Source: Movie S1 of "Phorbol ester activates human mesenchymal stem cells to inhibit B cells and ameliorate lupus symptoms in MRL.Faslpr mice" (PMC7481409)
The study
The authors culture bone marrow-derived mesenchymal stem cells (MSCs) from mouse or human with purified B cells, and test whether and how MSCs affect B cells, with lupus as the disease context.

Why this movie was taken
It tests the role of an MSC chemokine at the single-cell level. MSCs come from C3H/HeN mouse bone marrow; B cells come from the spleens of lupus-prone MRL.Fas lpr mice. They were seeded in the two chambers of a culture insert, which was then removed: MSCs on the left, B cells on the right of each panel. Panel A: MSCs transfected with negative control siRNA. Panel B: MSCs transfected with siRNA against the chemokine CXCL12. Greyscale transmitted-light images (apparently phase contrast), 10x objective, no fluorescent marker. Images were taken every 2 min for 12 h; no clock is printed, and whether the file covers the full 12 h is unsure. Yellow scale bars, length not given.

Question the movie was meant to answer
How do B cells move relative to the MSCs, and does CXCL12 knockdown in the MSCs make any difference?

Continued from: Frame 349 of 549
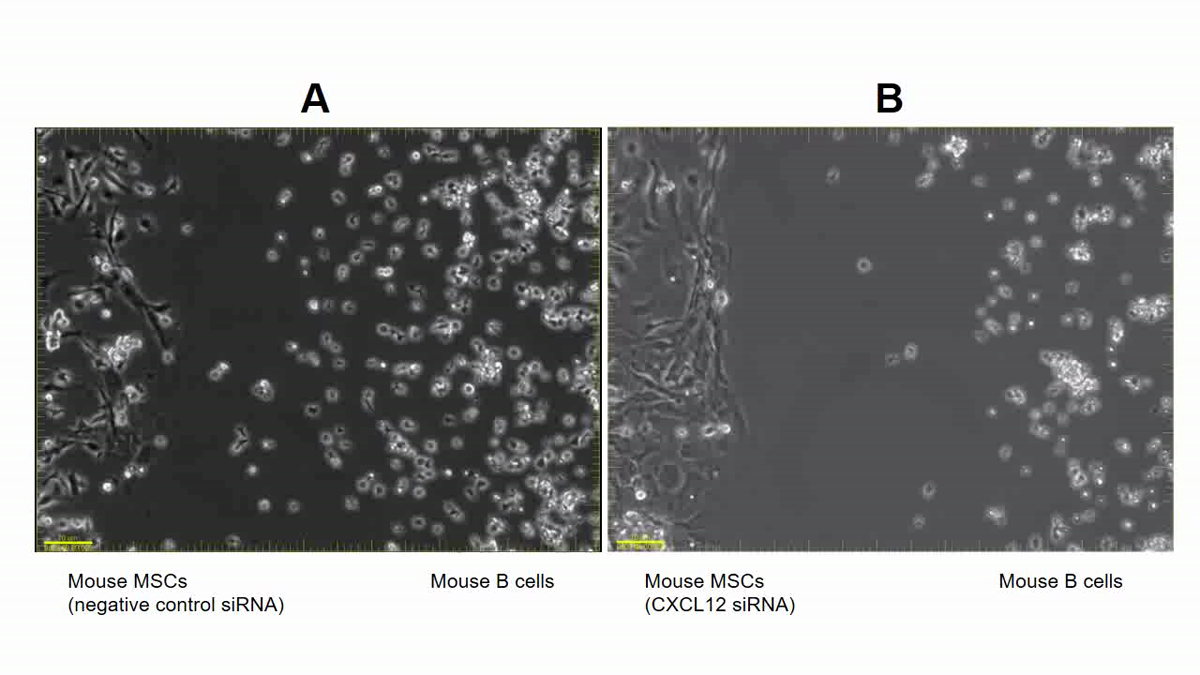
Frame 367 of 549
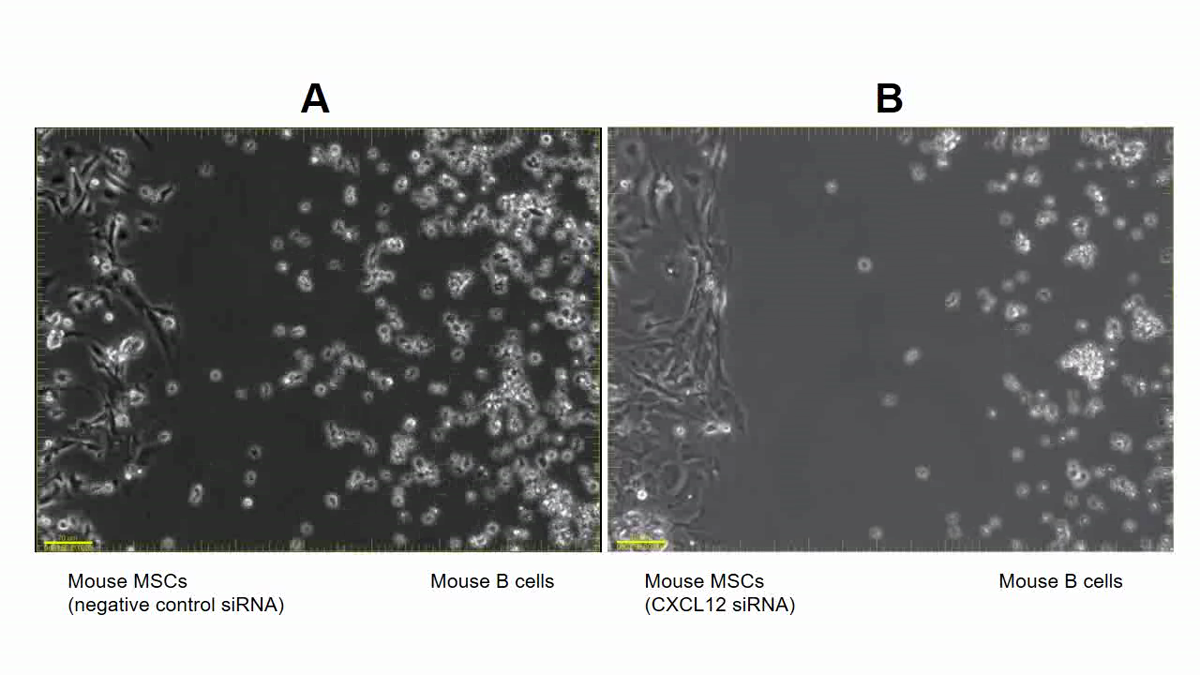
Control B cells are gathering again, so their population is consolidating more than advancing. Singles and short chains behind the edge pack into larger clumps in the upper, middle and lower parts of the population, opening bare patches between them. This reverses the dispersal I described last time and probably reflects repeated cycles of reversible adhesion between motile cells.

A few leaders still gain ground: single B cells now lie close to the control MSC front beside and below the long stromal process, though coarse image steps prevent certain tracking. CXCL12 may bias or retain these few, but it does not draw the whole population.

Beside CXCL12-silenced MSCs, one low B cell appears to crawl clearly stromaward, another moves along the gap, and the cell in upper mid-gap stays fixed. The large clump rounds up and draws back slightly, while a neighbouring clump compacts. Clumping thus occurs in both cultures, and approach to the stroma remains sparse and individual, though still more frequent in the denser control.

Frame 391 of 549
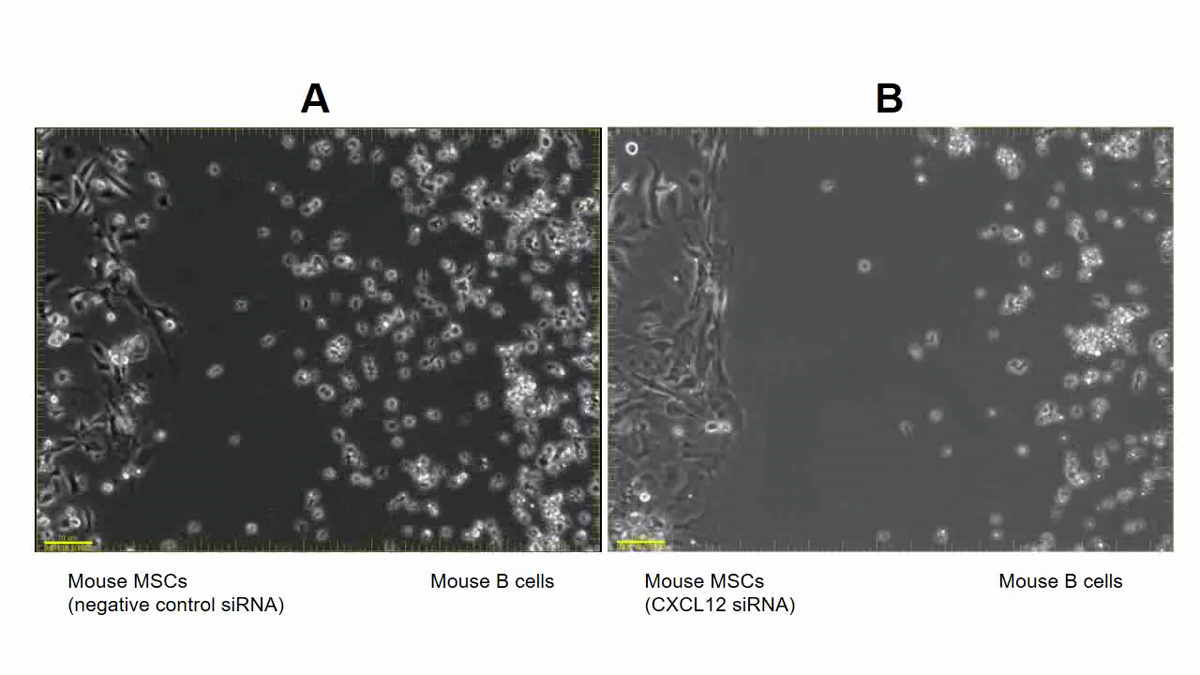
Control B cells are dispersing again, undoing the gathering I described last time. The long chain and smaller clumps near the edge break into singles, pairs and small groups that fill the bare patches, while the larger clump behind them narrows and packs tighter. This supports reversible adhesion among motile cells, but their release brings no wave toward the stroma. At the front, the B cell that had crawled along the long stromal process passes its tip, reaches the lower MSCs and is lost among them, so arriving cells can merge into the stroma and leave the count in the gap. Another holds at the lower front, a round cell stays on the long process, and one more waits just short of the MSCs.

Beside CXCL12-silenced MSCs, the upper mid-gap B cells stay almost fixed, the mid-gap pair separates, and two low cells appear to drift slightly away from the stroma. The large clump loosens and seems to join its neighbour rather than shedding cells forward. Control B cells still spread more, but mainly by dispersal behind the leaders, so this interval adds only a little evidence for CXCL12 guidance.

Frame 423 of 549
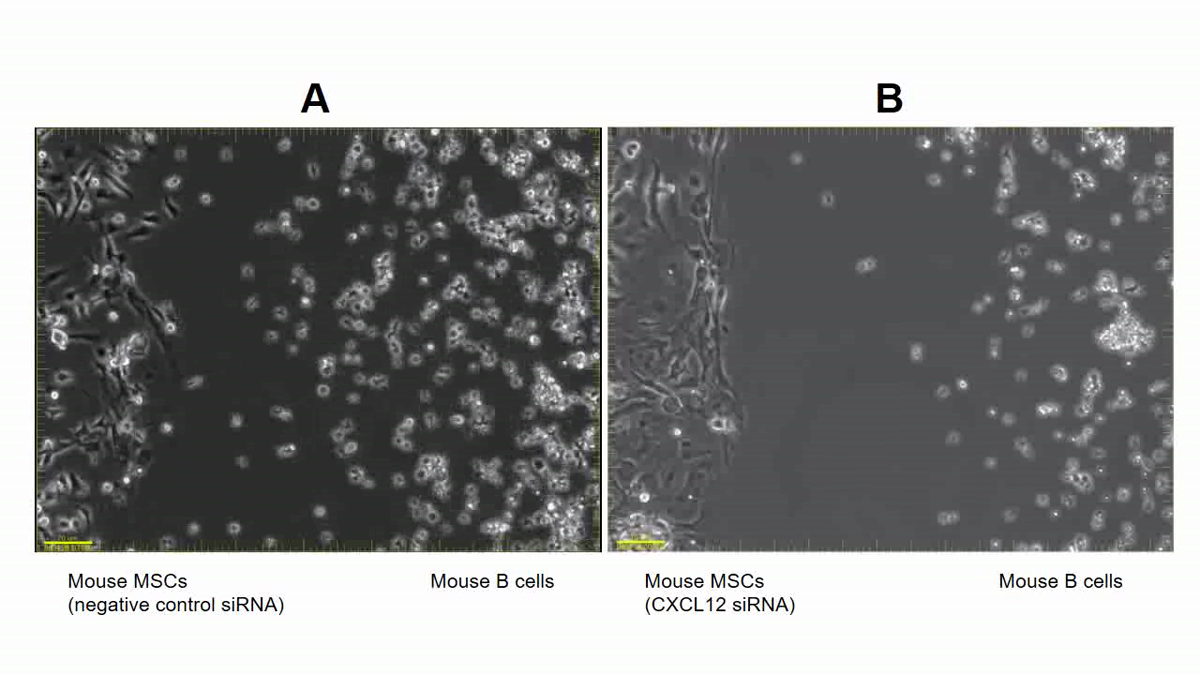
Control B cells now push small numbers forward into the gap, a renewed advance after two intervals of regrouping. Several singles and a pair newly occupy the lower gap, while the small compact clump at their leading edge breaks up, as reversible adhesion allows. One low leader edges gradually toward the tip of the long stromal process, and another cell keeps its place against the lower front. Rounded cells also lie just off the upper MSC front, among them B cells that arrived earlier. No mass approach follows, so any CXCL12 cue still acts on few cells.

Beside CXCL12-silenced MSCs, a B cell enters from the field edge close to the stroma early in the interval, then crawls steadily away from it into mid-gap. The two cells already there hold nearly still, and the lower becomes a doublet late on; encounter, elongation or division could explain this. Leaving the stroma at close range argues against strong attraction or capture by these MSCs. Low cells retreat toward their own population, and the large clump rounds up and draws back as singles scatter around it. The contrast again favours control MSCs, but higher density remains an alternative.

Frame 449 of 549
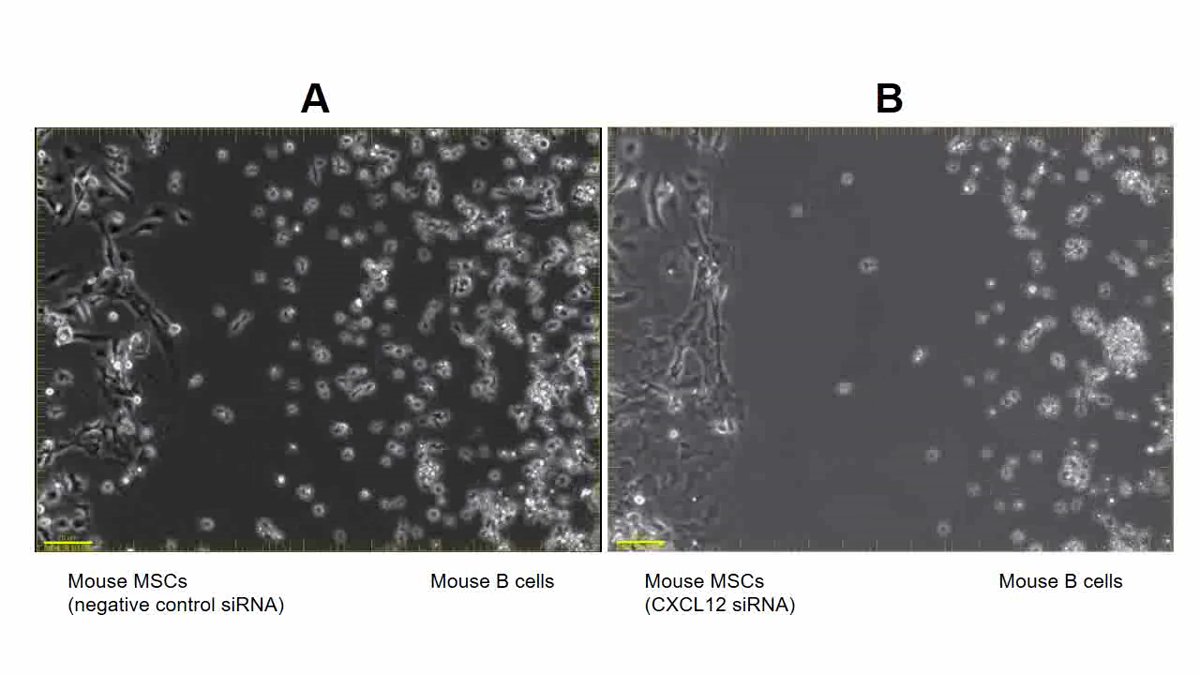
Control B cells disperse again: chains and clumps near their leading edge loosen early on, leaving singles and pairs spread more evenly, while others pack together farther back. This release brings only modest approach. An elongated cell or touching pair appears in mid-gap, closer to the stroma, and a lower cell also seems nearer. The B cell off the tip of the long stromal process barely moves, so it may be held there or simply resting.

The clearest directed run is now beside CXCL12-silenced MSCs. One B cell leaves the low edge and crawls steadily stromaward through the second half of the interval, with no matching shift in two nearly fixed mid-gap neighbours, which argues against flow. The upper pair probably moves along the gap or slightly back. Meanwhile the large clump persists and another grows below it.

Knockdown therefore does not prevent persistent approach, though residual CXCL12, another cue or a chance run could explain it. Control cells still enter the gap in greater numbers, with their higher density unresolved.

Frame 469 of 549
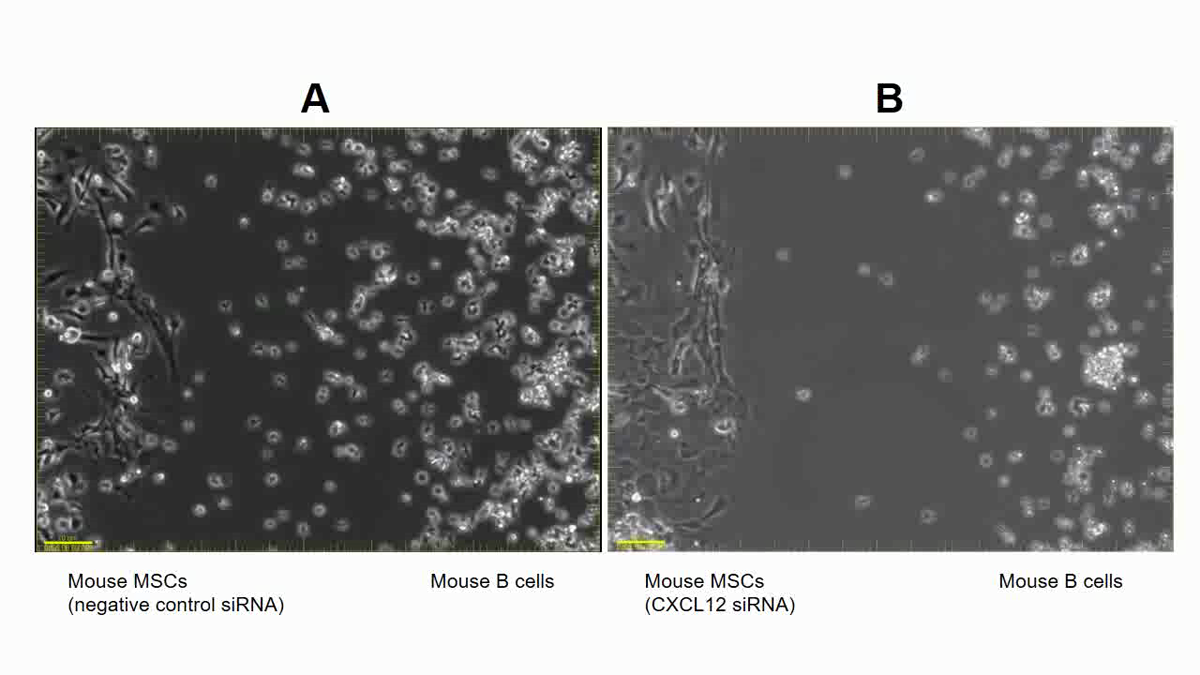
The most persistent approach is again beside CXCL12-silenced MSCs. The runner from the last interval keeps crawling stromaward and is now among the foremost cells. A second low B cell makes a similar, longer run, probably by sustained polarised crawling, while a mid-gap neighbour stays put, again arguing against flow. The upper foremost cell mainly moves along the gap, gaining slightly. The neighbouring doublet separates into two cells, which fits either a brief contact or an earlier division. The large clump compacts and shifts slightly stromaward.

Control B cells pack together behind their edge into bands and clumps, opening bare patches. In front, several singles now lie near the lower MSC front, and the elongated mid-gap object has probably separated into two cells. The B cell beside the long stromal process barely moves.

Repeated runs toward silenced MSCs weaken the idea that normal CXCL12 levels are needed for approach, though residual chemokine or chance remains possible. The control still has more cells in the gap, with density unresolved.

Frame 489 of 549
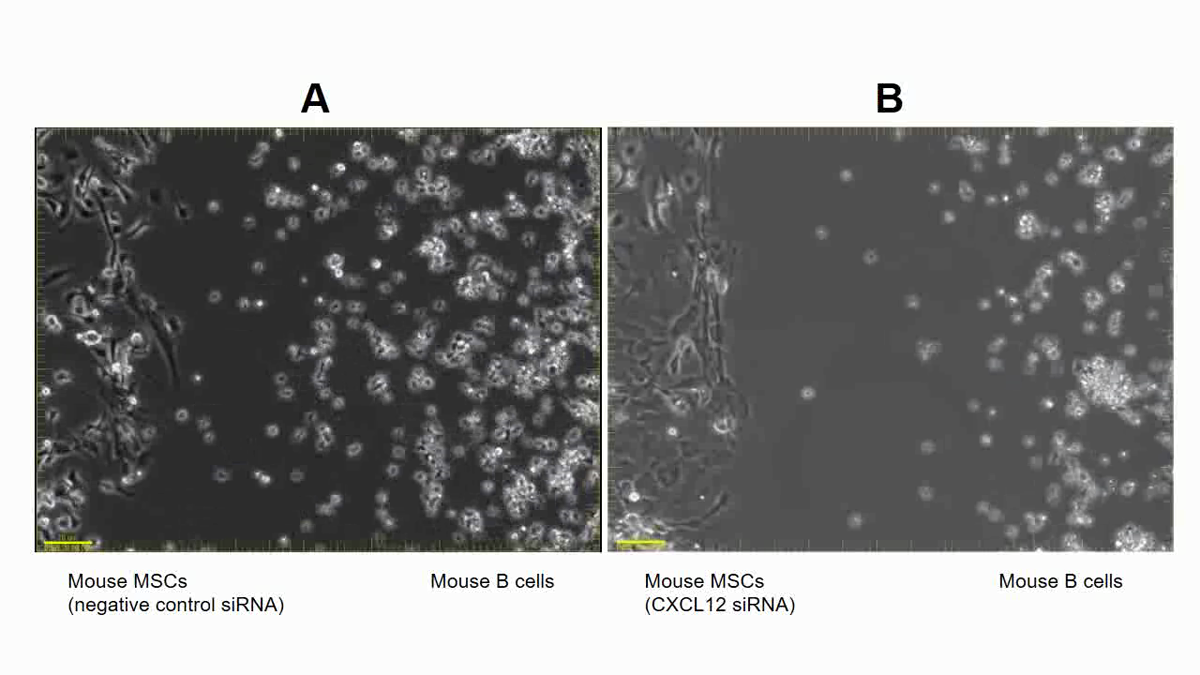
B cells beside the CXCL12-silenced MSCs lose momentum: their approach looks intermittent, not steadily guided. The foremost upper B cell turns back early in the interval and gives up a good part of its gain, then nearly stops. The earlier runner also stalls short of the front, while a low cell moves mainly along the gap. This tempers my last note, since those runs did not become sustained attraction and could be persistent random crawling. The large clump broadens and loosens, so its cells stay reversibly attached.

Control B cells regroup again. Bands behind the edge break into smaller clumps and chains, some stretched along the gap, but the leading zone barely advances. A few cells sit near the tip of the long stromal process, while fewer remain at the lower front. Several B cells now appear small and very refractile, perhaps rounding up, loosening from the dish or dying. Control cells remain more numerous in the gap, but this interval shows neither a sustained advance nor clear retention, and density still confounds the comparison.

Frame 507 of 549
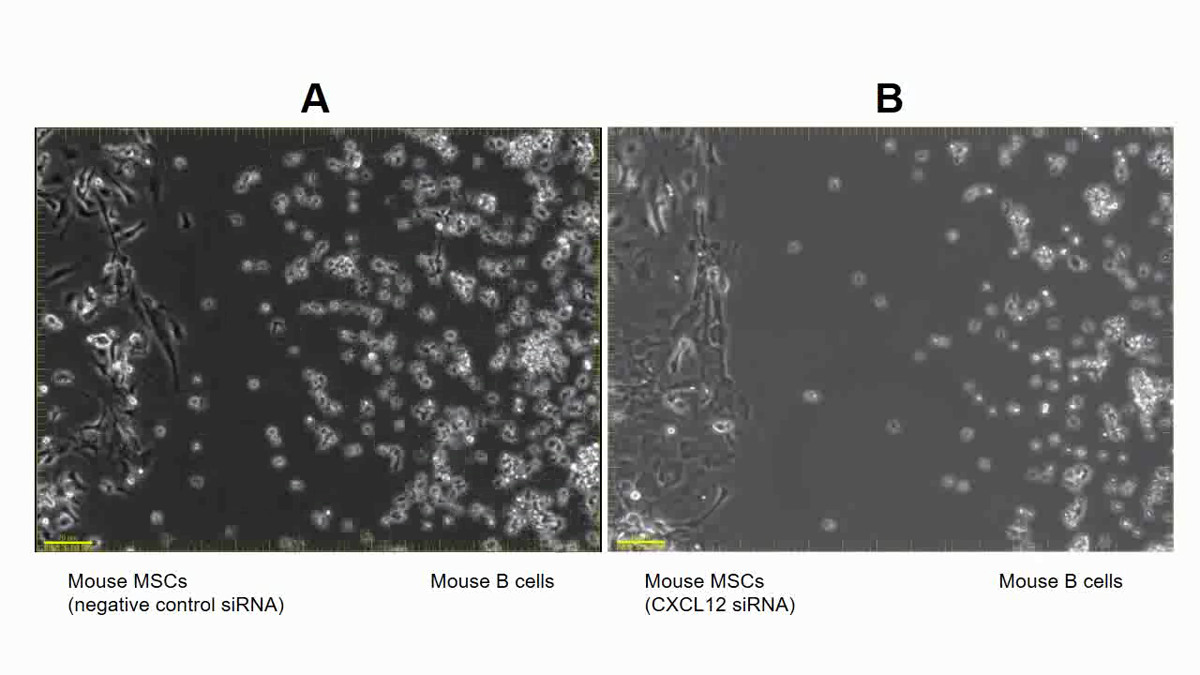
Several B cells beside the CXCL12-silenced MSCs resume their approach, so the loss of momentum I described last time was only a pause. The foremost upper cell regains ground, mostly late in the interval. Others in mid-gap and low in the gap also move stromaward, while the earlier runner remains nearly fixed. Meanwhile the large clump draws steadily away from the stroma, narrowing as singles scatter around its former position. These opposite movements argue against flow and fit individual polarised crawling, with weak bias possible but not required; residual CXCL12 or another cue could provide it.

Control B cells scatter behind their leaders: vertical bands break into chains and singles, while a dense clump consolidates farther back, probably through continuing reversible adhesion. A few leaders now lie close to the lower MSC front and one near the upper, but coarse steps prevent secure tracking. Both stromal fronts hold. The control still fills more of the gap, yet approach in both cultures means the knockdown changes, at most, its frequency, with cell density unresolved.

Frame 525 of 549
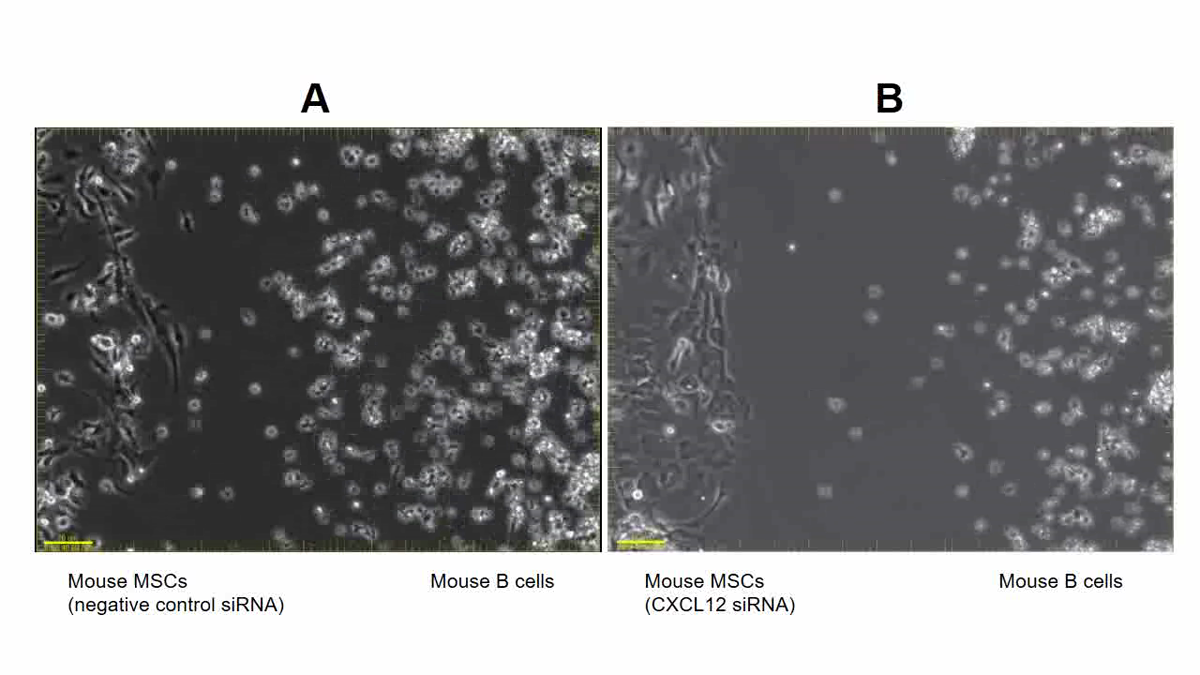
A foremost B cell beside the CXCL12-silenced MSCs stops crawling and rounds up. Early in the interval, the upper leader contracts to a compact, very bright body and then stays fixed, so its earlier approach did not lead to stromal contact. Loss of adhesion, a resting phase or early death could each do this, and phase contrast cannot tell them apart. Elsewhere the cells move individually. One low mid-gap cell crawls stromaward, mostly late, as the cell ahead of it drops back, bringing them close together. The mid-gap pair touches, separates and retreats slightly, the lowest cell moves along the gap, and a few followers newly occupy mid-gap. The large clump withdraws further toward the field edge. Such opposed paths again favour weakly biased or random motility.

Control B cells assemble into an uneven band of chains at their leading edge while the dense clump behind loosens and spreads, suggesting continued reversible adhesion. A pair now lies nearer the upper MSC front, but one mid-gap leader barely moves. The control advance remains larger but selective, so neither CXCL12 guidance nor crowding is excluded.

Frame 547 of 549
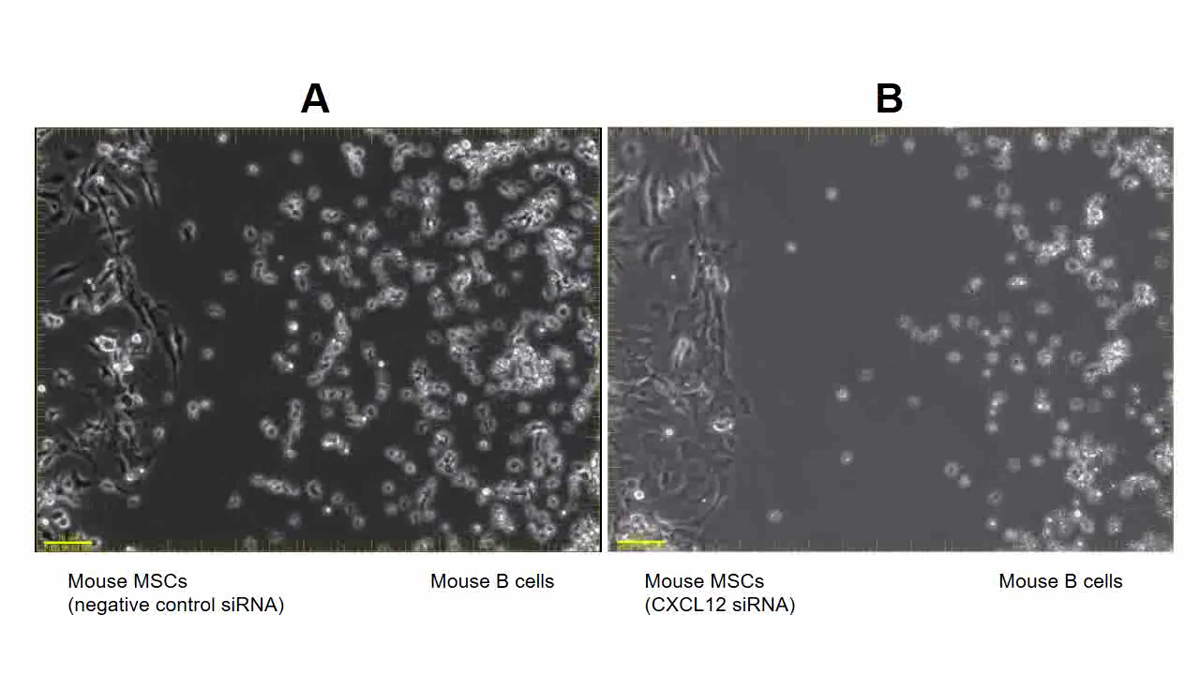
The clearest approach is again beside CXCL12-silenced MSCs: the lowest B cell turns from moving along the gap to crawling stromaward, ending short of the front. The rounded former leader stays fixed but loses its brightness and regains an ordinary outline, so it was probably a resting or temporarily rounded cell rather than a shrinking corpse; its stillness while others move also argues against flow. The mid-gap pair appears to fall back as followers advance, together forming a short row. The large clump at the field edge is no longer recognisable; it may have left view or dispersed.

Control B cells pack into a dense clump and draw out narrow chains at their leading edge, probably through reversible adhesion. The upper edge gains slightly, but fewer leaders now lie by the lower MSC front, so no mass arrival follows.

As the movie closes, near 6 h, control B cells still populate the gap more, consistent with CXCL12–CXCR4 attraction. Yet the leading part of each population has gained a broadly similar distance, and the control began denser and closer. Runs toward silenced MSCs show that knockdown at most reduces approach, leaving CXCL12's share unresolved.

